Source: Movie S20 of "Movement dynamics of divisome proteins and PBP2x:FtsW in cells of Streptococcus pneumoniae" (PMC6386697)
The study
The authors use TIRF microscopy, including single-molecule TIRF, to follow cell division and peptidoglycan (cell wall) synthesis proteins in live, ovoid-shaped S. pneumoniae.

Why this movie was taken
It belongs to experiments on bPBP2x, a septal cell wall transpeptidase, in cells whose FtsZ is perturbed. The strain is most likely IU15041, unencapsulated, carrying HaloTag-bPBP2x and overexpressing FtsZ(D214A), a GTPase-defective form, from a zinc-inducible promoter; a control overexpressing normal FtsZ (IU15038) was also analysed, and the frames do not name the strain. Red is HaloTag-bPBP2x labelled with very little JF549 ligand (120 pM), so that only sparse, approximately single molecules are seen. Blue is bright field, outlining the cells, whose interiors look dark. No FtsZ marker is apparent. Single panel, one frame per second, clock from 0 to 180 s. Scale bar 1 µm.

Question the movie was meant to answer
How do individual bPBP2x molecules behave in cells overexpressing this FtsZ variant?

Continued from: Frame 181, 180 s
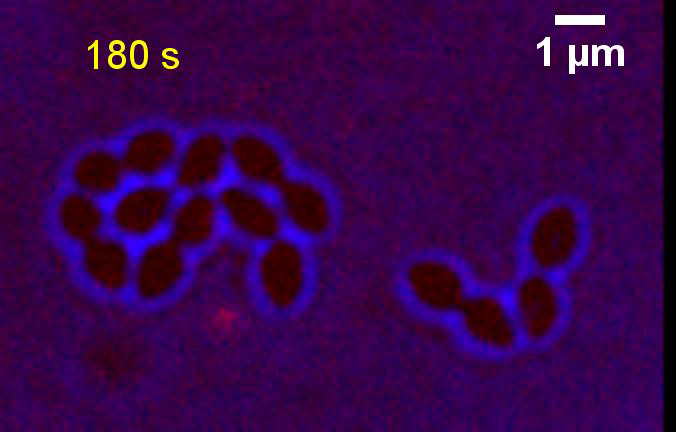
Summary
Pneumococci build their dividing wall at midcell, where treadmilling FtsZ organises the site, FtsW polymerises glycan strands and bPBP2x crosslinks them. Sparse dye labelling let a few bPBP2x molecules be followed here; most copies were unseen. They show two kinds of motion. In the lower chain cell, bPBP2x jumps about 0.25 µm between consecutive frames, reverses often, and comes and goes throughout, as expected of membrane diffusion; two copies are visible at 44, 48–49, 83 and 91 s, so exchanges may mimic some jumps. In the cluster, two molecules instead move slowly and in one direction. One crosses nearly the width of its cell from 0 to about 49 s, covering about 0.45 µm and fading near the far side. The other appears on the flank of the end cell by about 100 s, follows the cell's edge to the pole over some 0.65 µm, pauses around 142–150 s, and vanishes between 163 and 164 s. A few weak signals stay put and may be immobile protein or dye. By 180 s no distinct molecule remains in any cell.

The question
The movie answers it partly. Individual bPBP2x molecules either diffuse fast in the membrane or travel directionally at about 11 nm/s, each of the two slow tracks lasting most of a minute. Directional movement therefore persists in these cells. If the strain does overexpress FtsZ(D214A), that fits the wider finding that wall synthesis, rather than treadmilling, moves bPBP2x (PMC8563077, PMC10994846). Both tracks are slower than the normal mean of about 20 ± 6 nm/s (PMC12214887), but two projected paths on curved cells give minimum speeds. In another movie of the study, probably of normal bPBP2x, the longest tracks also run at about 10–13 nm/s. Slowing cannot be claimed. The strain is inferred, FtsZ is unseen and no control appears in this movie, so neither the speed nor the abundance of diffusing molecules can be assigned to D214A.

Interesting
First, the end cell's molecule runs along the cell edge to a pole instead of crossing at midcell. The study's supplement reports misplaced planes of wall synthesis on FtsZ(D214A) overexpression, so this may be bPBP2x building wall on a tilted or misplaced plane. Confidence that the motion is directional is high, but confidence in the cause is low to moderate. Co-imaging FtsZ and fluorescent D-amino acids, with and without a transpeptidase inhibitor, would test it.

Second, separate molecules in the chain vanish together between 44 and 45 s and between 49 and 50 s. bPBP2x may switch between a slow, visible state and diffusion too fast for one-second frames. Confidence is low to moderate, because focus change or coincident blinking could do this. Faster imaging, with fixed cells as a photophysics control, would test it.

Third, the lower chain cell shows labelled bPBP2x repeatedly while its relatives are mostly dark. It may contain more bPBP2x, or have bound more ligand by chance. Confidence that the difference is biological is low; saturating labelling with a second dye would compare total protein between cells.

